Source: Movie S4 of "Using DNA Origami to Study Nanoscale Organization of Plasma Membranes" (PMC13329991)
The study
The authors build fluorescent DNA origami "pegboards" (about 60 x 60 x 6 nm) whose single-stranded DNA handles hybridise to lipid anchors inserted in the outer plasma membrane of living mouse embryonic fibroblasts. They follow single pegboards to probe nanoscale membrane organisation, varying handle number and arrangement.

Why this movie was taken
It belongs to a set comparing pegboards with different handle layouts. This one should be the 72-handle design, with handles covering 38.5 x 36 nm, used as the control for 8-handle designs. Anchors are two-chain (2C) lipids. Bright spots are pegboards labelled with ATTO594 on monomeric streptavidin; this is a single greyscale channel without track overlays. The printed clock runs from 0 to 10.00 s; the file has 501 frames. Scale bar 10 µm. Cell outlines are not marked.

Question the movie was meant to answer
How do individual pegboards of this design behave on the living cell membrane over time, for comparison with the other handle layouts?

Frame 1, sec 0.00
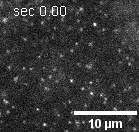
The outer leaflet of a living mouse fibroblast's plasma membrane is the system here, and DNA pegboards lying flat on it are the probes. Each pegboard's handles pair with two-chain lipids whose tails sit in the outer leaflet, so one 60 nm raft can hold a patch of up to 72 anchored lipids together. Lipids normally diffuse quickly and independently, but in other work on fibroblasts, the cortical actin mesh and the transmembrane proteins tied to it hinder even outer-leaflet molecules. A pegboard with many anchors should feel more membrane drag and meet more of these obstacles than one with eight; its motion over the next 10 s tests that.

At this moment the pegboards are sparsely dispersed, with several dozen separate ATTO594 spots spread across roughly 20 µm of membrane, far enough apart for most to be followed individually. Their brightness varies, probably through differences in streptavidin labelling, height relative to focus, or movement during the exposure. A few pairs and broader patches, such as the doublet near the left edge, could be neighbours, small aggregates or pegboards in motion. The diffuse glow at upper right is probably out-of-focus signal. One frame cannot separate mobile from confined pegboards, or surface from internalised ones.

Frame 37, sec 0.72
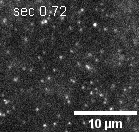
The pegboards are behaving as two loose groups: many barely move, while a minority move or come and go within tenths of a second. The brightest pegboard in the upper half, and several in the lower half, stay within about 0.2-0.3 µm of where they started. Outer-leaflet phospholipids, which in other cells diffuse at about 0.3 µm²/s even with actin fences intact (PMC4265843), would spread about 1 µm in this time, so these pegboards are strongly slowed or confined. Drag from many anchors and corralling by actin-linked membrane proteins would both fit, but so would adhesion to the glass or capture in a membrane pit.

The transient group shows in close encounters. At upper left, a second pegboard sits about 0.5-0.8 µm from a dim resident from 0.08 to 0.58 s, drifting only about 0.3 µm, then is lost within one 20 ms frame while the resident stays. It was held nearby for half a second, not passing; release, blinking or bleaching could each end it so abruptly. Above it, a bright pegboard comes within about 0.5 µm of another by 0.72 s. That one is probably a mobile pegboard passing a neighbour; proximity alone does not show binding.

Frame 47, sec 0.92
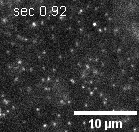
The resident pegboards hold their places while faster ones pass between them, and one close encounter can now be read as an overlap without lasting binding. At upper left, the bright pegboard and its dimmer neighbour close from about 0.5 µm until they are unresolved at 0.84-0.86 s. A streak follows at 0.88 s, and by 0.92 s the bright one, most likely the same particle, lies about 1.3 µm away, with the dim one left behind.

That step implies roughly 5-10 µm²/s, a crude single-event estimate. It is close to what a free 60 nm origami should manage in water, so this pegboard, and the hazy patches that shift around the residents at lower centre, may be unbound or barely anchored near the membrane.

Another pegboard does the opposite: about 1.2 µm from the brightest resident, a spot turns bright by 0.78 s and stays put through 0.92 s. A fainter signal had flickered at that same place since about 0.3 s, so its dyes recovering is a simpler reading than a new capture from solution.

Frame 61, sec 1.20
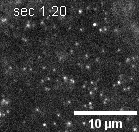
The membrane appears to carry pegboards in two mobility states: residents held nearly still, and a mobile fraction that travels far while staying near the surface. The bright upper-left pegboard, if it is one particle throughout, wanders back to about 0.8 µm from its dim neighbour around 1.02 s, then leaves, reaching about 2.3 µm away by 1.20 s. Its steps give a crude 1.5 µm²/s. That is below my earlier single-step 5-10 µm²/s and slower than a free origami should move, yet several times faster than a single outer-leaflet phospholipid in other cells (about 0.3 µm²/s, PMC4265843). Anchoring by many handles is therefore unlikely. Because it stays in focus, it is probably held by very few anchors or skims just above the membrane.

Hazy patches that flash and vanish, as at lower left around 1.02 s, still fit unbound pegboards.

The pegboard beside the brightest resident goes dark at 0.98-1.00 s and returns at the same place. Another appears at right by 1.04 s, is missing at 1.18 s, and is brighter at 1.20 s, all within about 0.2 µm. Two pegboards that stay put while their light switches off and on are more simply blinking than unbinding and rebinding.

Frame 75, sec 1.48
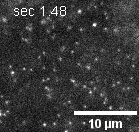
The resident pattern loses two members here, and dye behaviour explains at least part of it. The pegboard beside the brightest resident is missing from 1.34 s, flashes once at the same place at 1.38 s, then is gone. The bright one at right holds until 1.42 s, and only a dim spot flickers there afterwards. Gaps and flashes at an unchanged position favour blinking; the final losses could be bleaching or release. Meanwhile another pegboard appears at lower right by 1.30 s and stays within about 0.2 µm.

A bright pegboard at far left, present from 1.22 s, shows an intermediate behaviour. It takes steps of 0.3-0.9 µm yet ends only about 0.6 µm from where it appeared. The wandering upper-left pegboard likewise now lingers within about 1 µm, after covering more than that in under 0.2 s. Both step at roughly 1.5 µm²/s, too fast for a raft held by many anchors, so weak attachment is likeliest. Corralling would explain why such quick particles stay local, but these tracks are still too short to exclude chance returns.

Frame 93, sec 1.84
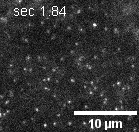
The mobile pegboards look locally confined while a stable set of residents stays in place. The far-left one, if correctly linked, steps at about 1.5 µm²/s from frame to frame, but over a quarter of a second its spread corresponds to only about 0.5 µm²/s. It stays mostly within about 1 µm and is still bright at 1.80-1.82 s. The upper-left wanderer also kept within about 0.8 µm from 1.20 s until it was lost after 1.58 s. Fast steps with restricted spread favour corralling, as actin-linked proteins produce in other cells, over free diffusion; two short tracks cannot prove it.

In the left half, a pegboard appears by 1.70 s and holds within about 0.2 µm through 1.84 s, too briefly to call lasting capture. A second bright spot that seems to arrive beside the lower edge at 1.70 s is an old resident, back in place after about 0.2 s of darkness.

The resident near the top dims between 1.74 and 1.78 s with little movement, and a dim one at right brightens by 1.60 s at a nearly fixed position. Light changing without travel points to dye blinking, focus or overlap, so arrivals and departures cannot all be read as binding and release.

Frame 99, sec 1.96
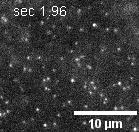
The stationary pegboards keep their places while a mobile one meets a resident and moves on, strengthening the reading that contact need not lead to lasting attachment. At far left, a faint patch about 1 µm from a dim resident lies where the far-left wanderer was at 1.82 s, so it is probably that same particle. It closes in by 1.88 s, and the two form one compact bright spot at 1.90 s. The signal broadens at 1.92-1.94 s, and by 1.96 s the dim resident remains alone beside a faint haze. The wanderer has probably passed over or beside it for under 0.1 s, and has now gone beyond the patch that held it, so any corral there was leaky.

Several neighbours in the left half hold separations of roughly 0.5-0.9 µm throughout. That is far wider than one pegboard, so they are probably separate pegboards, each slowed by its own anchors, local obstacles or adhesion to the glass. A dim resident at the lower edge brightens at 1.88 s and is lost completely in the next frame without moving; bleaching of a last dye fits well, though blinking and release remain possible.

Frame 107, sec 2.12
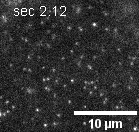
Mobile pegboards keep moving around a stable set of residents, and the haze beside the far-left resident now looks like the departing visitor. It shifts away by 1.98 s, and a compact bright pegboard is nearby at 2.02 s, about 0.9 µm farther on. If the link is right, the particle came back into focus, which supports a pass-by over a dye flare. It moves only about 0.2 µm by 2.04 s, then about 0.4 µm and 0.9 µm by 2.06 and 2.10 s, and is lost by 2.12 s. Those steps give a crude 3 µm²/s, and with the focus changes, suggest brief or partial membrane contact; whether it was anchored is uncertain.

By contrast, two pegboards in the lower-left half hold within about 0.2 µm through 2.12 s, slowed by anchors or an obstacle. Neither is clearly a new arrival: one has flickered on and off at the same spot since the movie began, and the other was faintly present from about 1.8 s. The bright pegboard at right, in place with gaps since about 1.04 s, dims at 2.10 s and is gone at 2.12 s, through release, blinking or bleaching.

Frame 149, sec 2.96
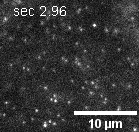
The membrane keeps its long-lived residents while other near-stationary pegboards appear beside them. In the lower half, a second pegboard appears by 2.54 s beside a dim resident, and a third by 2.82 s. They remain 0.6-0.8 µm apart, too far for one pegboard, so they may share a region of obstacles or glass adhesion rather than bind each other. At upper centre, a haze passes over a resident at 2.26-2.40 s. The resident, dim but present at that spot since the start, is still there afterwards and brightens in place, most strongly at 2.70-2.90 s. The haze is probably unbound pegboard drifting across, and nothing here requires a landing.

Dye behaviour confuses such counts. A bright resident near the lower edge is missing at 2.40 s but back in place by 2.46 s, most simply through blinking, so some of my earlier "arrivals" may be reappearances. The central resident falls to about half its brightness by 2.40 s without moving and stays there, suggesting partial bleaching. A left-central pair becomes one dim spot, then disappears by 2.82 s, through bleaching or release.

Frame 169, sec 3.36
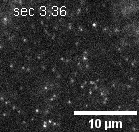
The membrane captures or slows one pegboard's journey in plain view near the centre. A dim mobile pegboard can be followed almost frame by frame from 2.94 s, covering about 1 µm by 3.16 s, a crude 1 µm²/s. Where it arrives, a compact spot flares by 3.20 s and holds its place within about 0.1 µm through 3.36 s. The simplest reading is a visitor slowing there, yet a second, dimmer spot lies about 0.5 µm away and by 3.34-3.36 s about 0.8 µm away, on the side it came from. So the visitor may instead have met a pegboard already there, whose dyes lit up, and started back out. The site showed little signal just before, which leaves both open.

The residents hold. The pegboard that appeared beside the lower-half pair by 2.82 s is still there, dimmer, at 3.04 s, but missing by 3.08 s, with a faint haze about 1 µm away soon after. Its partners stay within about 0.2 µm, so if it was released they kept their own attachments; bleaching or blinking remains possible, and the haze may be unrelated.

A broad haze sweeps around the pair at 3.22 s and is gone by 3.30 s, probably unbound or barely anchored pegboards.

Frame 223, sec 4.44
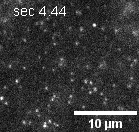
The membrane keeps much of its resident population through another second, and some new holds outlast the brief captures seen earlier. In the upper-left half, a pegboard appears by 3.54 s and a spot stays within about 0.2-0.3 µm through 4.44 s. At 1.5 µm²/s it would typically have spread over 2 µm, so strong slowing by anchors, an obstacle or glass adhesion is likely. A hazy streak overlaps it at 4.26 s and is gone by 4.44 s, leaving it in place. Another pegboard, about 0.8 µm from a lower-left resident, holds from 4.06 s.

The cluster right of centre largely keeps its arrangement, suggesting separately restrained pegboards.

The bright central pegboard goes mostly dark at about 3.46-3.60 s but is back at exactly the same place at 3.62-3.70 s before it is lost, so it was held there for about half a second and blinked. A bright spot 2.7 µm away at 3.72 s is a different particle: crossing that distance in one 20 ms frame would need far faster motion than even a free origami. A far-left resident roughly doubles in brightness at about 3.9 s and stays bright without moving, through dye recovery or an unresolved second pegboard.

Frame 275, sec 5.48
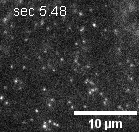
The membrane keeps much of its resident framework for another second, while some restrained pegboards still creep and others are replaced. Beside the brightest resident, a dim pegboard is bright from about 4.7 to 5.14 s and dim again by 5.48 s, ending only about 0.5 µm from its 4.44 s position. If it is one particle, it moves at a crude 0.06 µm²/s, far below the mobile fraction, as strong anchor drag, local obstacles or glass adhesion could produce.

At lower centre, one member of a vertical pair is lost after 5.04 s, while another spot appears on the partner's far side, 1.6 µm away, and stays through 5.48 s. The newcomer is already visible at 5.00-5.04 s while the old member is still in place, so these are two pegboards, not one released and slowed again.

The bright resident at the lower edge is dark at about 5.24-5.34 s and back in place by 5.36 s, again favouring blinking. The lower-left pegboard first noted at 4.06 s holds until 4.78 s and is gone at 4.80 s, a visible hold of about 0.7 s ended in one step, as bleaching or release would.

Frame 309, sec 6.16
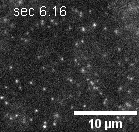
The membrane keeps its resident framework while individual holding sites gain and lose pegboards. In the left half, one is bright from 5.70 to 6.04 s, staying within about 0.2 µm where 1.5 µm²/s would typically carry it about 1.4 µm, and is missing at 6.16 s. A second appears about 4 µm away by 5.94 s and stays put. They overlap in time, so this is not one pegboard hopping. Brief capture or weak anchoring fits, as does blinking.

Losses are similarly selective. The lower-edge group falls from five clear spots to three by 5.94 s, while its bright pair stays, so release or bleaching acts on single pegboards.

Right of centre, a bright member is lost between 5.70 and 5.82 s, yet others keep a slanting row roughly 5 µm long, about 1 µm apart. They may share a linear feature, such as a membrane fold or actin bundle, but nothing marks either, and chance alignment remains possible.

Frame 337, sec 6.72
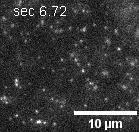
The membrane's residents change brightness at fixed positions, while one new pegboard is held beside an old one. At left, a second pegboard appears at full brightness in one frame at 6.56 s, about 0.7 µm from a bright resident, and is still there at 6.72 s. It is too early to say whether its anchors or an obstacle have slowed it lastingly. The left-half pegboard missing at 6.16 s is back at the same place by 6.18 s and lasts until about 6.35 s, so its gap was most simply blinking.

Dyes also fail in place elsewhere. A resident above the left pair flares at 6.26-6.34 s, dims by 6.44 s, then is missing from 6.54 s; several dyes recovering and then bleaching would fit, as would release. The brightest resident itself drops by about a third at 6.40 s without moving, as loss of one of several dyes would produce. At right, a resident goes dark at about 6.34-6.42 s, then returns within 0.1 µm and about twice as bright; dye recovery fits, or a second pegboard arriving at the same spot.

The slanting row now offers weaker evidence for a linear feature. One member is lost between 6.44 and 6.54 s, and a bright pegboard holds just off the line from 6.34 to 6.62 s before disappearing by 6.72 s. Local slowing therefore need not follow the row.

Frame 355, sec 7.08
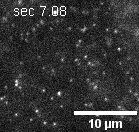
The membrane keeps its slowed pegboards in place while mobile ones pass close by. At left, the second pegboard of the bright pair is still about 0.7 µm from its neighbour at 7.08 s, so its hold now exceeds 0.5 s. At 1.5 µm²/s it would typically have spread about 1.8 µm, making restraint by its anchors, an obstacle or glass adhesion likely. At right, a haze lies almost 1 µm from a bright resident at 6.78 s, overlaps it at 6.84 s and has separated by 6.90 s; the resident does not shift, another contact without capture.

At the lower edge, a very bright particle streaks between a dim resident and a point 1.1 µm away at 6.70-6.74 s, is lost as that resident flares at 6.78 s, and seems to reappear beside it at 6.86-6.90 s before leaving. The resident is unchanged after each visit. The moves imply several µm²/s, so one weakly anchored or unbound pegboard, or small aggregate, returning repeatedly is more likely than independent blinking.

Near the centre, one pegboard dims in place and is gone by 7.02 s, probably through bleaching or blinking. Another, about 2.3 µm away, appears by 6.96 s and holds, too briefly to call it captured.

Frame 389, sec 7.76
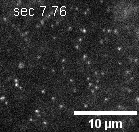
The membrane lets neighbouring pegboards creep independently while mobile ones pass through their groups. Above centre, the two members of a close pair drift apart from about 0.8 to 1.2 µm, mostly after 7.54 s, so they are not rigidly joined. Each shifts only 0.2-0.3 µm, a crude 0.03 µm²/s, so strong anchor drag or local obstacles fit better than complete immobilisation.

The brightest resident of the upper half is lost at 7.22 s in one frame. It had not moved by more than about 0.1 µm in 7.2 s and had been dimming in steps since about 4.5 s, so bleaching of its last dye is likelier than release. Loss of signal therefore need not mean loss of the pegboard.

Right of centre, a group swells into a bright patch at 7.20 s, and a haze lies about 1.4 µm away at 7.42 s. By 7.54 s several compact spots remain, most persisting to 7.76 s. One or more pegboards probably passed through, though the haze cannot be linked securely. Near the lower edge, another appears between three residents at 7.64 s and is gone by 7.76 s without displacing them.

The bright lower-half pegboard of 7.08 s is strong for only about one frame, then a haze spreads nearby, so it was probably a fast particle crossing focus. The left pair now exceeds 1.1 s together, strengthening the case for restraint.

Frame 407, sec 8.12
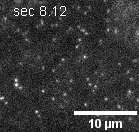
The membrane appears to gain a slow pegboard while a resident is lost after an encounter. In the lower half, a haze at 7.88 s is followed by a compact spot almost 1 µm away at 7.90 s. It then shifts only about 0.5 µm by 8.12 s, a crude 0.3 µm²/s, so landing and anchoring is plausible, though the link is unproven. A resident 2 µm away fades to about half its brightness around the same time, but it is seen together with the newcomer and remains faintly in place, so nothing was transferred between the two sites.

At lower left, a hazy visitor reaches a resident by 7.92 s, and two spots are resolved at 8.00 s. By 8.04 s both are missing, with a haze 1.2 µm away beside another resident, gone by 8.12 s. Earlier contacts left residents in place; here coincident bleaching or release could explain the loss, without showing displacement.

The left pair holds, now about 1.5 s, and the pair above centre stays about 1.2 µm apart, so its earlier separation has not continued. At right, a bright resident disappears between 8.02 and 8.04 s in a single frame, through release, bleaching or blinking.

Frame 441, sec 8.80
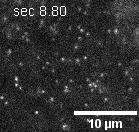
The membrane keeps restraining residents while a bright pegboard lingers near one, overlaps it and leaves without lasting capture. In the lower half, a bright spot about 1.3-1.5 µm from a resident comes and goes at 8.28-8.40 s and again at 8.52-8.58 s, with haze between. It is about 0.7 µm away at 8.66-8.68 s, overlaps the resident at 8.70-8.76 s and has gone by 8.80 s, leaving the resident in place at its former brightness. If this is one particle, it stays near the membrane for half a second while moving in and out of focus, so it is probably unbound or weakly anchored. About 0.1 s of overlap was not enough to hold it.

Left of the central resident, a pegboard is missing at 8.24-8.46 s and back at the same position by 8.52 s, favouring blinking over release. Between them, another holds within about 0.1 µm from 8.40 to 8.80 s, where 1.5 µm²/s would typically carry it about 1.5 µm. Anchors or an obstacle probably slow it. An upper-left pegboard's similar hold, at 8.34-8.46 s, ends by 8.58 s.

The pair above centre is now about 1.5 µm apart, so its separation has resumed. Each moves about 0.3 µm or less over the interval, consistent with independent slow creep.

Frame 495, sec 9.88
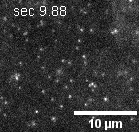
The membrane holds its residents while single signals fail and a very bright mobile particle sweeps past. The left pair has lost one member, dim at 9.16 s and missing from 9.34 s, after about 2.7 s together. Its partner stays put, brightening beside a patch by 9.88 s, so release, bleaching or blinking struck only one.

In the lower half, a pegboard visible by 9.16 s drifts only about 0.5 µm by 9.88 s, a crude 0.1 µm²/s, where 1.5 µm²/s would carry it about 2 µm. Anchor drag or obstacles probably slow it.

A very bright spot at upper left at 8.98 s does not simply switch off: it moves about 2.5 µm between 9.04 and 9.14 s, then spreads into haze. Left of centre, haze condenses into an equally bright spot at 9.42-9.46 s, which blurs, is compact again about 1 µm farther on at 9.52-9.54 s, and blurs once more. Each behaves as a particle diffusing in depth as well as sideways at 5 µm²/s or more, so these are probably unbound multi-dye pegboards or small aggregates. They may even be the same one, although the haze between does not prove it.

The pair above centre has closed from 1.5 to 1.2 µm, so its earlier separation looks like slow random creep rather than steady drift.

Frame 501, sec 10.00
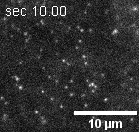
The membrane ends the movie in the same state: slowed residents hold while mobile pegboards explore the space around them. At left, the patch beside the bright resident moves below it by 9.90 s, resolves as a spot about 0.5 µm away at 9.94 s, and merges again at 9.96 s. Some of the brightening I noted at 9.88 s may therefore have been overlap. At 10.00 s a dim neighbour 1.6 µm away flares in place, either because the visitor reached it or because its own dyes recovered.

At lower left, a signal alternates between haze and a compact spot 0.7 µm from a resident at 9.94 s, without capture. Apparent steps reach about 2 µm in 0.02 s, so it is probably unbound, or more than one particle.

Over 10 s, the residents behave as if many anchors or local obstacles restrain them, but glass adhesion remains possible. Separating these needs the 8-handle comparison and tracking that excludes unbound particles and blinking.

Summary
Each pegboard pairs its handles with two-chain lipids in the fibroblast's outer leaflet, coupling many lipids into one slow raft. Drag from those anchors, and obstacles such as actin-linked proteins known from other work, would restrain it. Throughout the 10 s, most pegboards that could be followed were nearly stationary, while others moved or flickered between them. Of 64 sites occupied at the start, about 80% still held a pegboard within 0.5 µm at 1.84 s, 60% at 4.44 s, 40% at 7.08 s and a third near the end, against 3-9% expected by chance. A faint resident left of centre stayed within about 0.2 µm throughout; others crept, one above centre ending about 0.8 µm from its start. Mobile pegboards passed residents without lasting capture (0.86-0.92, 1.88-1.96, 6.78-6.90, 8.70-8.78 s), at crude rates near 1.5-5 µm²/s. That is well above the 0.3 µm²/s of single phospholipids in other cells (PMC4265843), so they were probably unbound or held by few anchors. Many apparent captures and releases were dyes switching at a fixed place. The brightest resident dimmed in steps from about 4.5 s and vanished at 7.22 s without moving, most simply by bleaching, so the decline in occupied sites overstates detachment.

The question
Partly. If this is the 72-handle design, its pegboards behave heterogeneously. Spots followed for 0.4 s or more had a median rate of about 0.01 µm²/s; four in five were below 0.03, and only about 4% exceeded 0.3. Fast or flickering particles are undercounted because their tracks break. Another clip from the same study, following one pegboard, shows a similar local range, about 0.003-0.03 µm²/s. The movie cannot show that handle number or layout causes this, because it contains one design. A companion movie of the set gave almost the same median rate, although its layout is not labelled. Nor does it establish true confinement: anchor drag, corralling and glass adhesion remain possible, while blinking, crowding and unbound particles break tracks.

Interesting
1. Residents range from fixed to creeping. Of 21 spots followed for at least 8 s, 15 ended within 0.4 µm of their start and five moved 0.7-1.0 µm; one longer move may be a mix-up between neighbours. The most fixed could be glass-stuck or tightly trapped, the creeping ones membrane-bound. The spread is clear, its cause uncertain. Imaging the upper membrane, cell-free glass and anchor-free pegboards would test it.

2. Contact rarely led to lasting capture, suggesting residents are not generally sticky. One far-left visitor (1.22-1.96 s) stepped at 1.5 µm²/s yet spread three times more slowly over a quarter of a second before passing a resident, as a leaky corral might produce. Moderate to low confidence: it is one track, and some visitors may have passed above the membrane. Two-colour pegboards with simultaneous axial tracking would separate passing from touching.

3. Some signals vanished and returned at one position (beside the lower edge, about 1.5-1.7 s; lower edge, 2.40 and 5.24-5.34 s; right, 6.34-6.42 s, returning about twice as bright). Blinking is likeliest, but a membrane site could recapture pegboards. Low confidence in recapture. A second, photostable label on each pegboard would distinguish these; if recapture occurs, markers for clathrin, caveolin and actin, plus actin disruption, could identify the sites.

